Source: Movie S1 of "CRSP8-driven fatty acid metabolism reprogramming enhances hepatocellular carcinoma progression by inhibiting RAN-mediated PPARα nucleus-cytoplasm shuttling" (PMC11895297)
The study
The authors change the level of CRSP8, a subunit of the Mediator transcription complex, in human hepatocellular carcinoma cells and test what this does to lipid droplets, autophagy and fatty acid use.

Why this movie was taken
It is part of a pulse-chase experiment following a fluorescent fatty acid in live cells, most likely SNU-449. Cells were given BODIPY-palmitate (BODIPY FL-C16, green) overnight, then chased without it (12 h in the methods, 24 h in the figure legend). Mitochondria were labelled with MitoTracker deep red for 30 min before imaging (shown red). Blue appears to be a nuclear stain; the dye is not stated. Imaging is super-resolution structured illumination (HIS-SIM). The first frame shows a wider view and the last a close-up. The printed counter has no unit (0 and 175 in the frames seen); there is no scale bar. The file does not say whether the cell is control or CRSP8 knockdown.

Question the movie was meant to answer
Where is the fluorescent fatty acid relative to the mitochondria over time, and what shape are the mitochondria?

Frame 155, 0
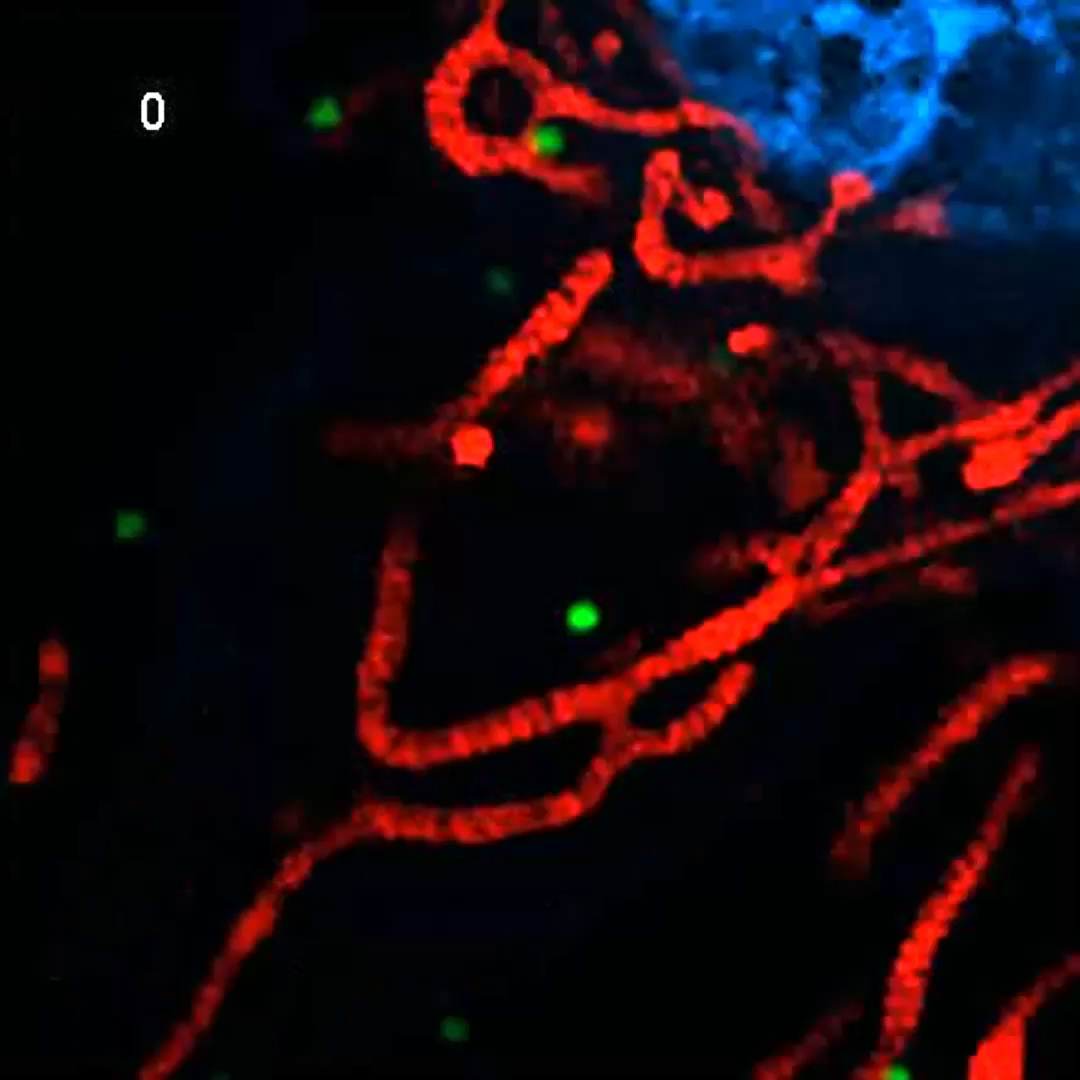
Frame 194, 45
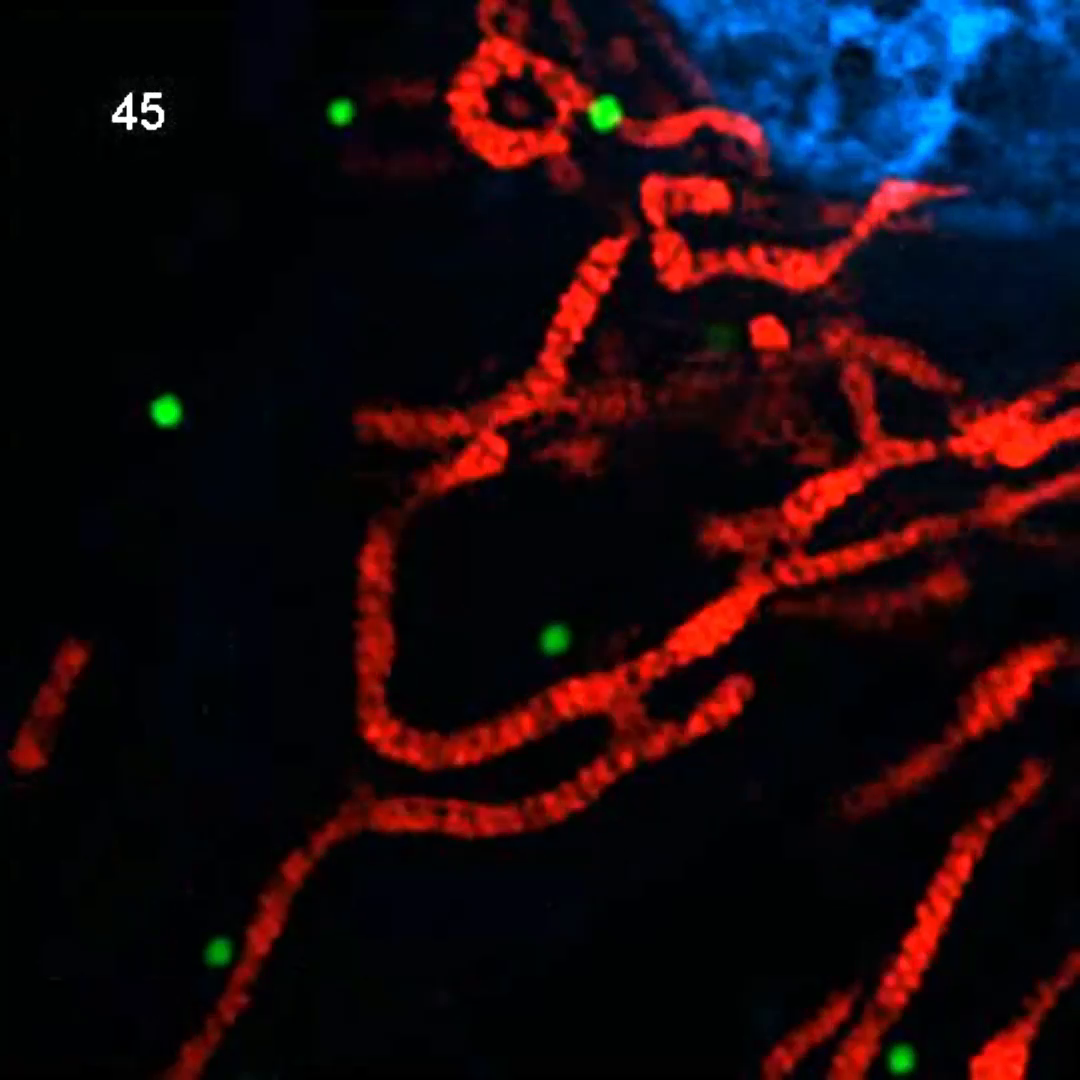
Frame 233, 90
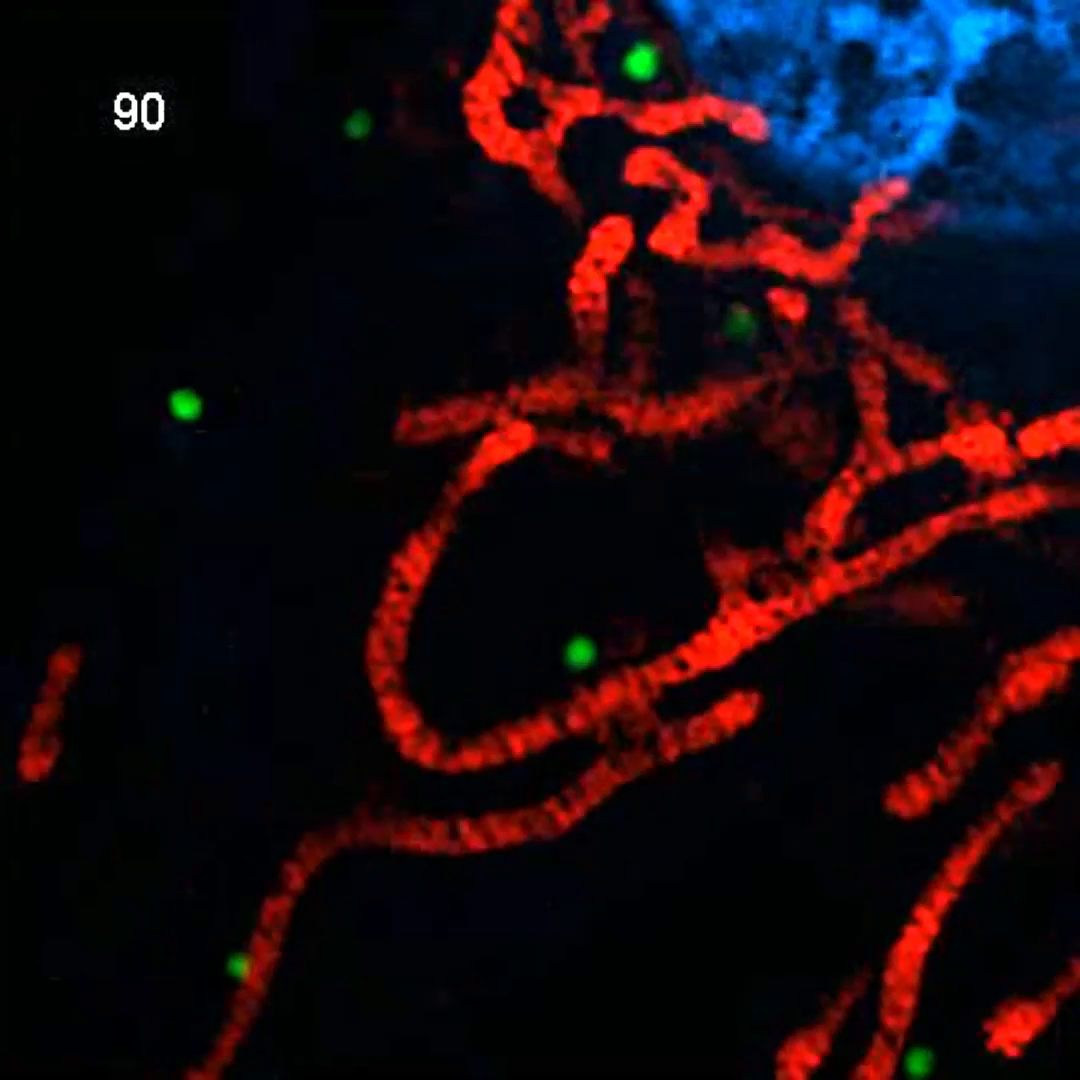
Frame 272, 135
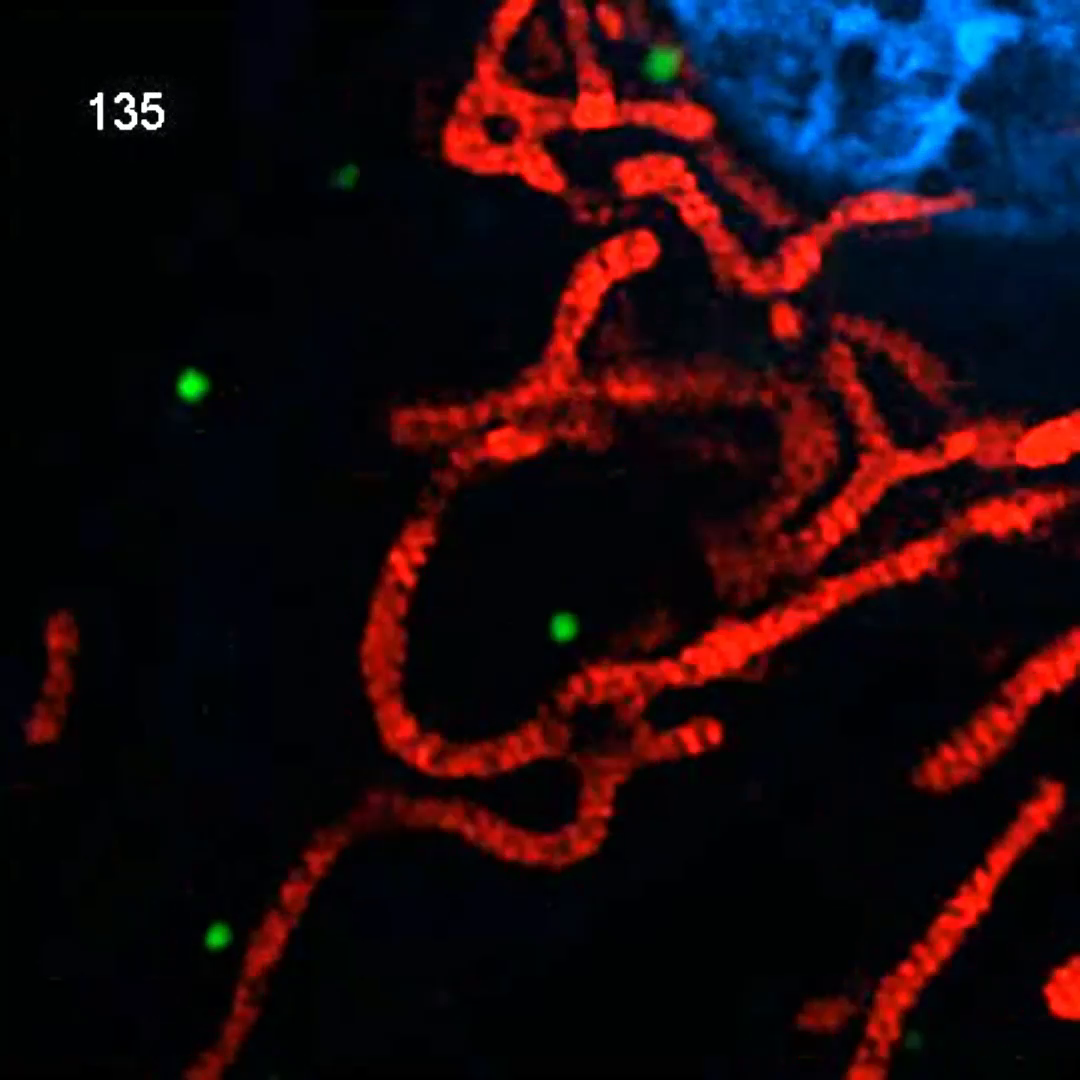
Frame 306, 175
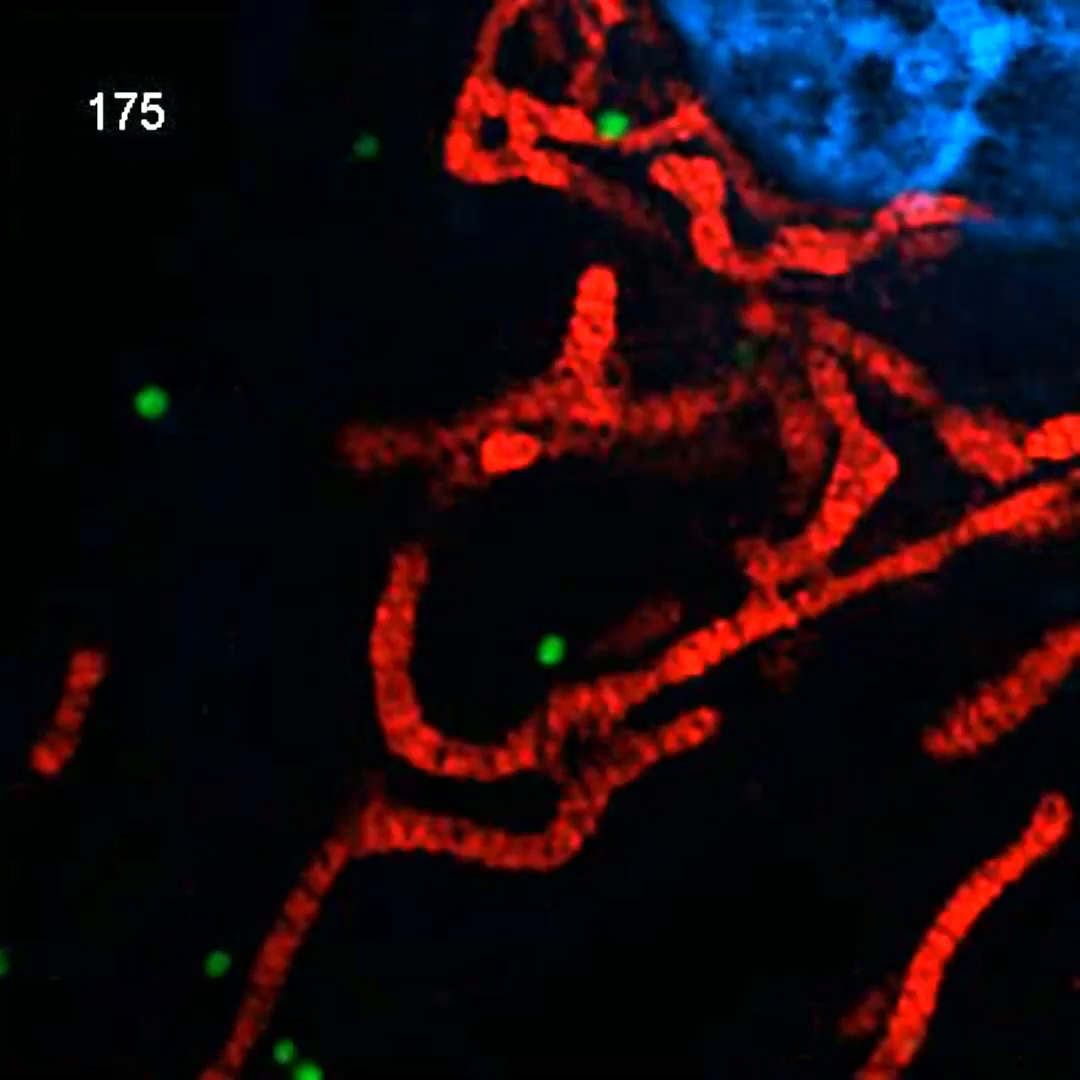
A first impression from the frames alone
A tiny isolated MitoTracker body keeps a dim BODIPY-palmitate punctum as its partner for most of the movie. Frames: a small round MitoTracker body sits apart from the network. A dim BODIPY punctum lies on the same side of it from clock 0 to about 110, is not distinct around 125-155, and is back beside it at 165-175. The two keep their spacing while both shift slightly. From about 100-110 the folded mitochondrion bends so that its vertex points at the body, and they nearly touch by 175. Known: droplets and lysosomes form tethered contacts with mitochondria, and small bodies can be fission products or mitochondria-derived vesicles. Inference: this may be a lasting mitochondrion-droplet or mitochondrion-lysosome pair, which the notes treated only as a faint punctum that vanished. It is the most persistent label-mitochondrion pairing in the close-up. The body could also be a steep tubule seen end-on.

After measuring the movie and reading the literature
Dim fat spot stays near a mitochondrial body
In one liver cancer cell a faint spot of fluorescent fatty acid stays about one to two mitochondrial widths from a small round piece of mitochondrial stain for about two minutes, almost never overlapping it, and the movie cannot show whether the two are joined or just drift side by side.

Whether this is a joined pair cannot be tested here: there is one pair in one cell, no z-stack and no droplet, lysosome or outer-membrane marker. The matched-distance comparison could be run on only ten pairs and split.

What is seen: a small round patch of MitoTracker lies in a gap between larger mitochondria at 36 of 36 time points, and a faint spot of fluorescent palmitate lies to its left or lower left. After removing display bleed the spot stands above empty cytoplasm at 24 of 24 time points from clock 0 to 115, is at or near noise at 120-160, and returns at 165-175. The first reader described that sequence correctly.

The steady spacing is overstated. The distance ranges from 30 to 65 px and doubles in the first step. The spot's bright area overlaps the body at 3 of 24 time points, by at most 6%. Steps are barely correlated (0.15, p = 0.12), though bright neighbouring puncta in Movie 2 reach only 0.37, so this test is weak. The common motion is mainly slow drift (0.92 raw, 0.43 detrended).

The steadiness evidence points both ways. Against a special pair: 23% of 87 nearby mitochondrial landmark pairs are as steady, as are 5 of 5 neighbouring punctum pairs and 5 of 7 matched punctum-landmark pairs in Movie 2, if the two wide views share a scale. For it: in the same movie none of 19 more distant and none of 3 matched punctum-landmark pairs is as steady. I therefore leave the interpretation open, leaning to two neighbours in a drifting patch.

The body need not be a free organelle. It is about tubule width, dims while the network does not, and joins the network at a low threshold at 16 of 36 time points. A tubule end or bend near the focal limit is my inference. The folded mitochondrion comes nearest at about clock 75-135, not at 175.

The passages read do not mention this pair. Fig. 4K resembles the other movie and follows a touching site for 180 s; Fig. S5 repeats the assay in HepG2. Droplets hovering beside mitochondria and leaving again are described in PMC10582609. All that would be new is the isolated look of the mitochondrial partner, which is untested.

Verdict: a real, ordinary-looking neighbourhood of two dim objects in one cell of unstated treatment. A z-stack with markers and many tracked pairs at matched distance would settle it.

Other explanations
1. Loose droplet- or lysosome-mitochondrion association, direct or through an unlabelled structure (about 33%). For: stays within 65 px for about 115 clock units, the steadiest punctum-landmark pair in its movie (0 of 22 others equal it), some slow common motion, reappearance nearby. Against: an almost constant visible gap, one 32 px change in a single step, weak step correlation, ordinary steadiness by Movie 2 standards. The step test has little power: two bright neighbouring puncta in Movie 2 reach only 0.37.
2. Stable tether between a free mitochondrial fragment or vesicle and a droplet or lysosome (about 5%). Against: all of the above, body joined to the network at low threshold at 16 of 36 time points. No marker tests it.
3. Bleed-through or reconstruction artefact as the source of the punctum (about 2%). Against: unmixed green is about 3.5-10 times the 99th percentile of empty windows at 24 of 24 time points to 115 and is offset from the red.
4. Bleaching rather than focus for the loss at 120-160: unlikely as sole cause, since brightness fluctuates without steady decline to 105 and partly returns at 165; other puncta did fade. Untested directly.

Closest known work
Nearest: PMC10582609 (opened, passages read): droplets in HeLa cells co-stained with MitoTracker Deep Red approach, tremble beside, and leave mitochondria repeatedly under starvation. Same: a droplet-like spot hovering near mitochondrial stain with a changing gap. Differs: dedicated droplet probe, many tracks, starvation, no isolated body. Left as new: only that the mitochondrial partner here looks isolated, which is untested.
PMC7769837 (opened, passages read): review dividing contacts into dynamic 'kiss-and-run' and anchored; the anchored class is defined by resistance to centrifugation, which this movie cannot test.
PMC8315056 (opened, passages read): SIM of droplet-mitochondrion edge distance in HeLa cells (458 nm before treatment); other probe, no isolated body.
PMC11895297 Fig. 4K (opened): touching label-mitochondrion site for 180 s in another cell.
Abstracts only: PMC9314359, PMC8429648, PMC8812330.

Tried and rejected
Wide-view survey for isolated bodies: two detectors missed the known body, discarded. First gap measurement (1 px throughout) counted background as an object; replaced in a check. First Movie 2 tracking let tracks jump and gave a false 0.59 control; redone with overlaid tracks. Matched-distance test run last: only 3 usable pairs in this movie, 0 as steady; 7 in Movie 2, 5 as steady. This made me drop an earlier judgement that the pair idea was refuted. Lengths in micrometres not given: no scale bar in either movie, and Fig. 4K is the other cell.

